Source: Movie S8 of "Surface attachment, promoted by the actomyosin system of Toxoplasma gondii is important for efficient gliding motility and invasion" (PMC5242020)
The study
The authors compare Toxoplasma mutants lacking core parts of the parasite's actomyosin system (actin ACT1, myosin light chain MLC1, myosin MyoA) and test what this system does in gliding motility and host cell invasion.

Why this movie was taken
It is one of several live recordings used to time host cell entry in the mutants. The parasite is an act1 conditional knockout, in which rapamycin triggers removal of the single actin gene. Parasites were released mechanically, added to human foreskin fibroblasts (HFF) and filmed after about 5 min of settling, with a 40x objective. One greyscale panel in DIC (transmitted light); no fluorescent marker is shown. The caption says one frame per second, but the printed clock (minutes:seconds, 00:00 to 17:56) and about 270 distinct frames suggest about 4 s between distinct images. The scale bar is unlabelled; it is 10 µm in the related figure.

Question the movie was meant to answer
Does a parasite without the actin gene enter a host cell, and if so, how long does it take and how do its shape and position change?

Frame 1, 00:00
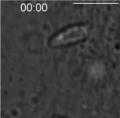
A single Toxoplasma tachyzoite lies on a fibroblast with no visible sign of entry yet. It is an elongated, slightly curved cell about 9 µm long, if the bar is 10 µm. Its dark outline is strong along both sides and around one end, as expected for a cell still largely outside the host. At the other end the outline fades beside granules that are probably host organelles; this could be a point of contact or just a tilt out of focus. I cannot yet say which end is apical, and no constriction is visible.

In wild-type parasites, apical secretory organelles (micronemes and rhoptries) release adhesins and the RON proteins that build a ring-shaped junction with the host membrane. MyoA, anchored with MLC1 beneath the parasite's plasma membrane, is thought to pull on short actin filaments coupled to those adhesins, driving the parasite through the junction in well under a minute while host membrane folds in as the vacuole.

This parasite has lost the actin gene, though residual protein cannot be excluded from the image. If it enters, the force may come from elsewhere, such as host membrane activity or another parasite mechanism. The signs to watch are a moving constriction, slow or stalled progress, and deformation of the body.

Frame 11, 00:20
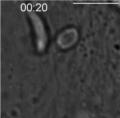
The first parasite shortens in place, either by tipping up on the fibroblast or by starting to pass its lower end into it. Its outline falls from about 9 µm to under 6 µm, mostly after 00:06, with both ends drawing in by about 2 µm while it broadens slightly. The microtubule-supported pellicle normally keeps a tachyzoite elongated, so a tilted view is likelier than true shrinkage, although contraction or rounding cannot be excluded. In the study's fast act1 recording, a parasite shortens to a similar dark-rimmed oval just as its front goes in, so the shape alone does not rule out entry. Here the rim stays closed, with no constriction or inner lobe visible, so there is no direct sign of a junction. The rim already closes around the faded end by 00:04, so focus probably explains that gap better than host contact.

A second, slender, curved parasite arrives beside it. It changes heading as it comes in and advances at about 1 µm/s late in the interval. Actin-driven gliding can reach that speed, but small particles drift past in a similar direction at a similar pace, so fluid flow is probably carrying this parasite. Its contact with the host is not yet clear.

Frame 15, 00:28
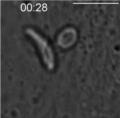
The second parasite probably catches briefly on the host surface and then moves on, while the first shows no visible progress toward entry. The newcomer's leading end creeps less than 1 µm until 00:24, kinks sideways at 00:26, and has advanced about 4 µm in the last 4 s, with the body following and bowing alongside the first parasite. A weak adhesive hold that lets go under flow would explain the pause and bend. The stop-and-start also weakens the case for simple steady drift, so residual actin-driven gliding or an uneven current remain possible.

At 00:28 its trailing half looks thinner than its leading half, but the dark rim runs along both and the profile changes within 2 s. Rolling or bending out of the focal plane is therefore likelier than squeezing through a junction.

The first parasite keeps its compact oval outline, unbroken rim and position, so it is held firmly. The newcomer's dark halo covers the host beside its lower end, so a front just beginning to enter there could not be seen.

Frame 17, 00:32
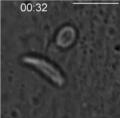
The second parasite is being swept across the fibroblast rather than gliding, and as it clears the first parasite it uncovers a possible first sign of entry. Its rear end swings about 4.5 µm in the first 2 s, outpacing the front, and then both ends shift roughly 2 µm in parallel. The crescent therefore travels largely sideways, at over 1 µm/s. Gliding tachyzoites normally advance along their long axis, so this favours fluid flow acting on a loosely attached cell and weakens the residual-gliding idea.

Its rear stays narrower than its front, so rolling out of focus alone may not explain that shape. The narrowing travels with the body, however, whereas an invasion junction would stay anchored to the host while the parasite passed through it.

The first parasite barely moves and keeps its closed rim, so its hold apparently survives the same current. From 00:30 a faint, low-contrast patch about 2 µm wide lies just beyond its lower end, where the host looked plain at 00:00–00:14. In the study's fast act1 recording the entering front first shows as a faint lobe like this beside a dark-rimmed oval, so the front may be going in; a host fold is the alternative. The thin strand beside it was already faintly visible before the neighbour arrived, so it is probably a host structure.

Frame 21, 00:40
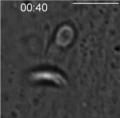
The second parasite has probably caught on the fibroblast again and is now rocking about a loose hold instead of being swept along. Its midpoint travels only about 2 µm in 8 s, far slower than before, in uneven steps that include a slight backward shift of its front. Between 00:38 and 00:40 the body swings by roughly 30°, with the rear moving about 3.4 µm and the front about half as far, so any attachment probably lies nearer the front. Fluid pushing on a weakly tethered cell could explain this. A brief twist from residual motility cannot be excluded, but there is no sustained advance along the long axis.

Its projected length falls from about 10.5 to 8.5 µm while the ends blur, which fits tilting of a microtubule-stiffened body better than shrinkage. No constriction stays fixed against the host.

The first parasite holds its place, still rimmed, and the faint patch beyond its lower end persists in every frame. A brief shadow from the neighbour would have left with it, so a front lying beneath host membrane is now more plausible. The strand keeps its place and borders this patch.

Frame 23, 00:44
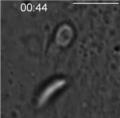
The second parasite is probably pivoting on one attached end while the current swings the rest of its body around. It turns by roughly 55° in 4 s, at a fairly even rate. One end sweeps about 7 µm while the other ends within about 1 µm of where it began, so a weak adhesive hold near that quieter end fits well. The free end swings away from the first parasite, the same general way the cell was carried earlier, as expected for a body lining up with the flow. The quieter end moves up to about 1 µm each way, so the hold is loose at best. In other work, tachyzoites also turn by actin-driven circling or twirling; residual motility cannot be excluded, but the body makes no clear forward advance here.

The body keeps its length near 8 µm and now looks evenly slender, which further weakens an invasion constriction as the reason for its earlier taper. Rolling remains likelier.

The first parasite stays rimmed and in place. The faint patch beyond its lower end remains, without clear growth, so any entry that has begun is slow.

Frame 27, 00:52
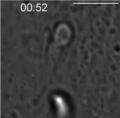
The second parasite is losing its hold and being carried out of view, so it probably never established a grip on the host. It keeps turning the same way, by roughly 75° in 8 s, with the largest jump between 00:46 and 00:48. The end that served as a pivot now slips too, by nearly 3 µm in that step and about 4 µm overall, which suggests a weak adhesive contact being dragged or released under flow. The body leads away with its far end already out of frame, so residual forward gliding cannot be excluded. Its remaining end broadens at 00:50, then brightens and tapers at 00:52, most likely from rolling or tipping rather than a junction.

The first parasite shifts only about 0.3 µm and stays oval, but its rim now opens at the lower end and becomes continuous with the faint lobe there. By 00:52 its rim is also weaker on the side facing the strand, where the strand's shading is denser. A front passing under host membrane would connect to the exposed body in this way, so early entry is more likely, although no distinct constriction is visible yet and a slight tilt could contribute.

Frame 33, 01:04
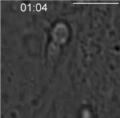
The first parasite is probably entering the host, and a waist now marks where its exposed and hidden parts meet. The lobe at its lower end, faintly visible since about 00:30, becomes progressively clearer from 00:56, about 2 µm wide and 3 µm long, and joins the rounded body at a narrow waist while the upper part keeps most of its dark rim. A front part under host membrane would lose contrast like this while the exposed rear kept it, and a junction could form the waist. The upper body shifts only about 0.6 µm, so progress is slow: in the study's fast act1 recording, the same stages from first lobe to loss of the exposed oval take only about 20 s. A host ruffle or fold beside a tipped parasite could look similar; a waist that stays fixed while the rear shrinks would settle it. The strand borders the lobe and could be host membrane involved in uptake.

The second parasite stands nearly end-on at 00:54, lies back down, slides sideways at about 1.5 µm/s and then mostly leaves view, consistent with weak attachment under flow.

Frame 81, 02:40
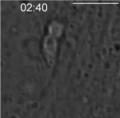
The first parasite is probably entering the host slowly, with its front as the lower lobe and its exposed rear above the waist. Until about 01:50 the exposed part moves backward: its rear edge and the waist both shift about 1.5 µm away from the lobe, which lengthens without advancing. A tipped cell lying down, or the host surface advancing over it, could do this. Then from about 01:52 to 02:28 the rear edge and the markings inside the lobe both move about 1.5 µm forward while the waist stays nearly fixed. Body sliding past a fixed waist is what passage through a junction should look like, so a ruffle beside a tipped cell is now less likely, though focus changes could contribute. The exposed rear shortens from about 4.4 to 3.3 µm and turns angular, while the lobe lengthens from about 3 to 4 µm, with a tapered extension beyond it.

Small projections flank the rear around 01:46–02:06 and mostly fade. In MyoA-deficient parasites, host actin-driven protrusions surround the parasite and push it through the junction (PMC5101828); these projections could be similar, but their origin is unclear. Entry is still incomplete about two minutes after the lobe first showed, far slower than the 20–30 s reported for controls (PMC3954763).

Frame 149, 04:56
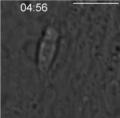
The parasite appears to be moving forward slowly and regaining a tachyzoite shape, with a small rear part still not visibly inside. Until about 03:26 it nearly stalls: the rear becomes rounder while the narrow waist persists. The rear edge then advances about 1.2 µm by 04:56, and the tapered front fills out into a broad lobe nearly 7 µm long. The waist widens from roughly 1.3 to over 2 µm, leaving a shallow notch and a faint transverse line. Relaxation of a tight host opening, or recoil of the compressed pellicle, could explain this.

The waist also shifts about 1 µm in the same direction as the rear, while the rear shortens by only about 0.5 µm. This weakens my earlier picture of a rear steadily passing through a fixed junction, although nearby host structures shift slightly the same way. Host membrane closing around the parasite could contribute, but no clear ruffles show that. Tilting into the focal plane could also lengthen the front.

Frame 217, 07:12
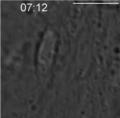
The parasite is probably completing entry, with most of the late change being loss of the constriction rather than forward travel. The transverse line across its body is still clear at 05:18, weak at 05:42 and essentially gone by 06:04. The notch on one flank lasts longer, then softens by 07:12, leaving a smooth, spindle-shaped cell roughly 9.5 µm long. If the line marked the host opening, its loss means the rear has cleared it or the opening has relaxed, and the microtubule-supported pellicle has regained its normal form.

The rear edge advances only about 0.7 µm, and nearby host granules shift 0.3–0.4 µm the same way, so true progress is slight. A thin dark line extending past the rear from about 06:04 could be host membrane drawing together behind the parasite, or just a fold.

Counting from the first faint lobe near 00:30, entry has taken at least five and a half minutes. DIC cannot show whether the vacuole has sealed, so a parasite still open to the outside at its rear remains possible.

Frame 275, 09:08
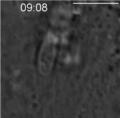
The parasite has probably cleared its constriction and now lies in or beneath the host membrane with its normal shape restored, but it has not quite stopped. Over nearly two minutes it stays a smooth spindle about 9.5–10 µm long, and neither the waist nor the transverse line returns. Its body and the markings inside it creep forward by about 0.3–0.5 µm while host granules around it stay put. This supports lasting release of the constriction, although a vacuole still open at the rear would look much the same. The slow creep could be a last part of entry or movement of the host material around it.

The front end, previously faint, gains a clear rounded outline by 09:08. A small tilt into focus probably explains most of this, since the advance is slight. The rear looks more pointed around 08:10–08:30, then blunter at 08:48; membrane drawing together behind it is possible, but the change does not last.

Blurred bodies, probably floating cells or debris, drift in from 08:30 and cover the rear by 09:08. The parasite is not displaced by them, but it also resisted the current before entry, so this stability alone does not prove internalisation.

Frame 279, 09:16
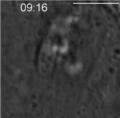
The parasite shows no further progress and stays put while an out-of-focus clump of cells or debris drifts over its rear half. Its flank and front end hold position to within a few tenths of a micrometre over 8 s, and no waist or transverse line appears on the part that remains visible.

The blurred bodies shift together by about 2 µm, roughly from the parasite's rear toward its front, as expected for a loose clump carried slowly in the medium. They are probably above the focal plane, so they need not touch the parasite, and its stillness beneath them says little about whether it is fully enclosed.

The front outline that became clear at 09:08 fades again by 09:16 without the tip moving. This supports a focus change, not forward travel, as the reason it appeared. With the rear hidden, any closing of host membrane there cannot be judged.

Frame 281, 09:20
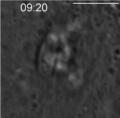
The parasite shows no further progress: it stays in place while the floating clump, now moving faster, passes over more of its front half. Its dark flank and the nearby host granules hold position within a few tenths of a micrometre, whereas the clump's central dark spot and lowest body travel about 2.5 µm in 4 s, against roughly 2 µm in the previous 8 s. The uppermost body moves only about half as far, so the clump is probably loose or tumbling in the medium rather than one rigid cell.

Because the clump slides past without dragging or bending the parasite, firm contact between them is unlikely. The rounded front becomes harder to trace, but overlying blur and focus can account for that, and the visible flanks show no new constriction. The rear remains too obscured to judge whether host membrane has closed behind it, so this interval neither strengthens nor weakens the case for completed entry.

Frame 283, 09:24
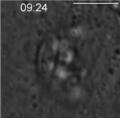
The parasite stays put with its spindle shape intact as the floating clump slides off its rear half toward its front and one side. Its outer flank, a dark spot inside its front half and the nearby host granules all hold position within a few tenths of a micrometre, while the main blurred bodies move about 1.5 µm, probably slower than in the previous 4 s. They also change spacing and shape as they go, which supports a loose, tumbling group carried by the medium, with no sign of firm contact with the parasite.

The opposite flank becomes traceable again as a continuous dark edge, and neither flank shows a renewed waist or transverse line. This fits lasting release of the constriction. The dark streak that seemed to extend the outer flank past the rear at 09:20 is gone, so it was probably shading from the clump, not host membrane. The rear is less covered but too blurred to show whether the vacuole has closed.

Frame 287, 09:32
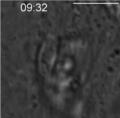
The parasite remains still and keeps its spindle shape as the clump drifts off its rear half. Its outer flank and the granules beside its front stay within a few tenths of a micrometre, and the rear end comes back as a faint rounded arc from about 09:26. No waist or transverse line returns along the exposed body, so the constriction has probably been lost for good. The rear arc shows no exposed knob like the one seen during entry, but DIC cannot show whether the vacuole behind it has closed.

A bright patch travels about 3 µm along the inner flank toward the front. It keeps the clump's direction and leaves the flank unindented, so it is probably overlying material, not a constriction or an organelle moving inside the parasite.

The clump's parts advance by roughly 2–4 µm and change spacing, as expected for loosely linked bodies carried by the medium. They now obscure the front tip, so slight advance there cannot be judged.

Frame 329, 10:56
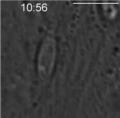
The parasite has probably finished passing its constriction, but it still creeps slowly forward. With the clump clear of it by 09:46 and out of view by 10:28, both ends are exposed, and the cell remains a smooth spindle about 9.5 µm long with no waist, transverse line or projecting rear knob. Its body and the bright spot inside its front advance together by about 0.5 µm, while the dark granule ahead of it and other host material keep their places. That is far slower than its forward slide at the waist, and too slow to show from one frame to the next. The bright patch on its inner flank left with the clump, which supports overlying material.

The host fibroblast stays active around it. A dark granule near the parasite's rear shifts by nearly 1 µm, and one of two beside its front fades or leaves focus, as ordinary organelle transport could cause. The host could therefore be moving the parasite too, but this does not tell us which side of the host membrane it is on.

A bright spot about 2 µm behind its front tip becomes more compact from about 10:28 and keeps its place within the body. It is probably part of the parasite, such as an organelle. Vacuole closure still cannot be judged in DIC.

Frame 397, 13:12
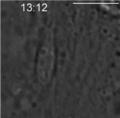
The parasite keeps moving slowly forward past the host structures around it, so it is not lodged. Its whole body advances by about 1.1 µm in just over two minutes, roughly 0.5 µm per minute, while the dark granule ahead of it and most host patches stay within a few tenths of a micrometre. Its flanks keep their spacing, and no waist or rear knob returns. Slow transport of a vacuole by the host, a host membrane still drawing over it, or residual force from the parasite could each do this, and DIC cannot separate them. The faint front tip also looks further on from about 12:04, as this movement predicts. The rear looks pointed at 12:04, blunter at 12:26, drawn out at 12:50 and indistinct by 13:12, so there is no lasting sign of host membrane closing there.

Host granules rearrange between frames, probably by organelle transport. By 13:12 two lie beside the parasite, and a similar haloed spot appears within its outline, joining a fainter one present since 12:04. These may be host organelles passing over or under it, or its own contents coming into focus. Granules above it would support internalisation, but their depth is unknown. The bright spot near its front fades by 13:12 but travels with the body as it does, so it is probably part of the parasite.

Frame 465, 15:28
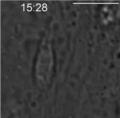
The parasite continues its slow forward creep with its normal spindle shape intact, and the space it vacates fills with small host-like structures. Its body advances a further 0.8–0.9 µm and drifts about 0.3 µm to one side in just over two minutes, while host patches stay nearly fixed, so the movement belongs to the parasite or its immediate surroundings. No waist returns. The front outline sharpens around 13:34–13:58 then softens, probably from focus.

The haloed spot inside its rear half is gone by 13:34. That speed suits a passing host organelle or a focus change better than a fixed parasite structure. The two granules beside the parasite linger, then fade.

From about 14:20 small spots gather at the rear, and by 15:06 a thin strand reaches roughly 4–5 µm beyond it, along the track the parasite has just left, before becoming indistinct at 15:28 as the rear looks slightly more tapered. Host membrane trailing from the entry site is possible, but a line of vesicles or a cell-surface fold would look similar. In wild type, twisting of the body is reported to help seal the vacuole; no rotation is evident here, and closure remains unresolved.

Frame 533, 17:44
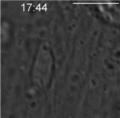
The parasite's forward creep has nearly stopped, and most of what remains is a small sideways shift. Its body drifts about 0.4 µm to one side with no more than about 0.4 µm of further advance. Its outer flank lies about 0.7 µm further out near the front, and the opposite flank now slants inward toward the tip, while the host granule just ahead stays fixed. A gentle swing of the front, host movement around the parasite or a change in focal depth could produce this. No sustained twisting is visible, and no waist or rear knob returns.

The trailing strand does not persist: separate spots occupy its path by 16:36, and by 17:44 a dark granule is distinct at the rear. That favours vesicles or host organelles lining up there over a stable membrane tail.

From 16:58 a bright body lingers at the front, with a dark granule beside it; it may be debris or a host vesicle. The flanks look thinner and fainter, as deeper settling or focus drift would cause. Apparent entry without the actin gene therefore still looks lasting, but vacuole closure and residual actin remain untested here.

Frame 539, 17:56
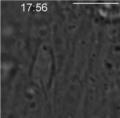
The parasite shows no further entry or reversal in the last seconds of the recording. Its flanks, the dark granule at its rear and the bright body at its front all hold position within about 0.2 µm over 12 s, and no waist or rear knob returns. Two fine dark lines that cross its front become a little sharper by 17:56. They could be folds in the host surface or its own tapered end coming into focus, and they do not advance. Blurred bodies drift past in the medium, roughly from rear to front, without disturbing it. This shows only that it remains held, as it was before entry.

Overall, a parasite meant to lack the actin gene apparently entered over about five and a half to seven minutes, stalling and deforming at a constriction. It then kept a normal shape for over ten minutes, creeping about 3 µm further forward before nearly stopping. Actin-driven gliding was never clearly seen, so host membrane activity or another parasite force may have contributed. Gene loss in this individual, residual actin and vacuole closure all remain unverified by DIC.

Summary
In wild-type Toxoplasma, MyoA and short actin filaments are thought to pull the parasite through a ring-shaped junction with the host membrane, in 20–30 s in controls (PMC3954763). This parasite, meant to lack actin, took minutes. It lay flat on the fibroblast at 00:00, then shortened to a compact oval by 00:20, by tipping up or by starting to enter. It held there while a second parasite was swept past, probably by flow (00:10–01:04).

A faint lobe lay beyond its lower end from about 00:30 and joined it at a clear waist by 01:04. From 01:52 to 02:28 the body slid about 1.5 µm forward past a nearly fixed waist, as expected for a cell squeezing through a host opening. Progress stalled until about 03:26, then the front broadened and the waist widened (04:56). The transverse line was gone by about 06:04, and a smooth spindle remained by 07:12. The parasite kept that shape but crept about 3 µm further forward by about 15:30, past host structures that stayed put, then nearly stopped. A floating clump hid parts of it around 09:08–09:32.

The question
The movie answers this partly. A parasite treated to lose the actin gene very probably entered, taking about five and a half to seven minutes from the first faint lobe (about 00:30) to loss of the constriction (about 06:04–07:12). Its shape went from a compact oval (00:20) to a two-part body with a waist (01:04–04:56) and back to a spindle (07:12). It advanced in steps, with a stall, and kept creeping forward for about eight more minutes.

The start is uncertain because the second parasite covered the site until 00:30. The end is uncertain because DIC cannot show whether the late creep was still entry or movement inside the host, or whether the vacuole closed. Gene loss in this individual, residual actin protein and the source of force are also untested. One parasite gives no rate.

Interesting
1. *Unequal attachment.* The first parasite held its place while its neighbour caught, pivoted and was lost. Apical secretion may have anchored only the first, or their actin levels may differ. The difference is clear, its cause a guess. Test: measure detachment under controlled flow, with microneme staining and an excision reporter in each parasite.

2. *Same route, different pace.* The study's fast act1 recording shows the same sequence, a dark-rimmed oval with a faint growing lobe, finished in about 20 s. Here it took minutes, with the waist lasting to about 06:00. Resistance of the host opening or the force available may differ between parasites. Moderate confidence, because each is one cell. Test: film labelled junction protein (RON4) and host membrane in three dimensions.

3. *Forward creep after the waist is lost.* The parasite moved about 3 µm between 07:12 and 15:30 while nearby host granules stayed put. The movement is clear; its cause is a guess. The host may transport the vacuole, or host membrane may still be drawing over the rear; host protrusions push MyoA-deficient parasites in (PMC5101828). Test: film host actin, microtubule and membrane reporters, add an outside-only stain at 07:00, and inhibit host actin using drug-resistant parasites.

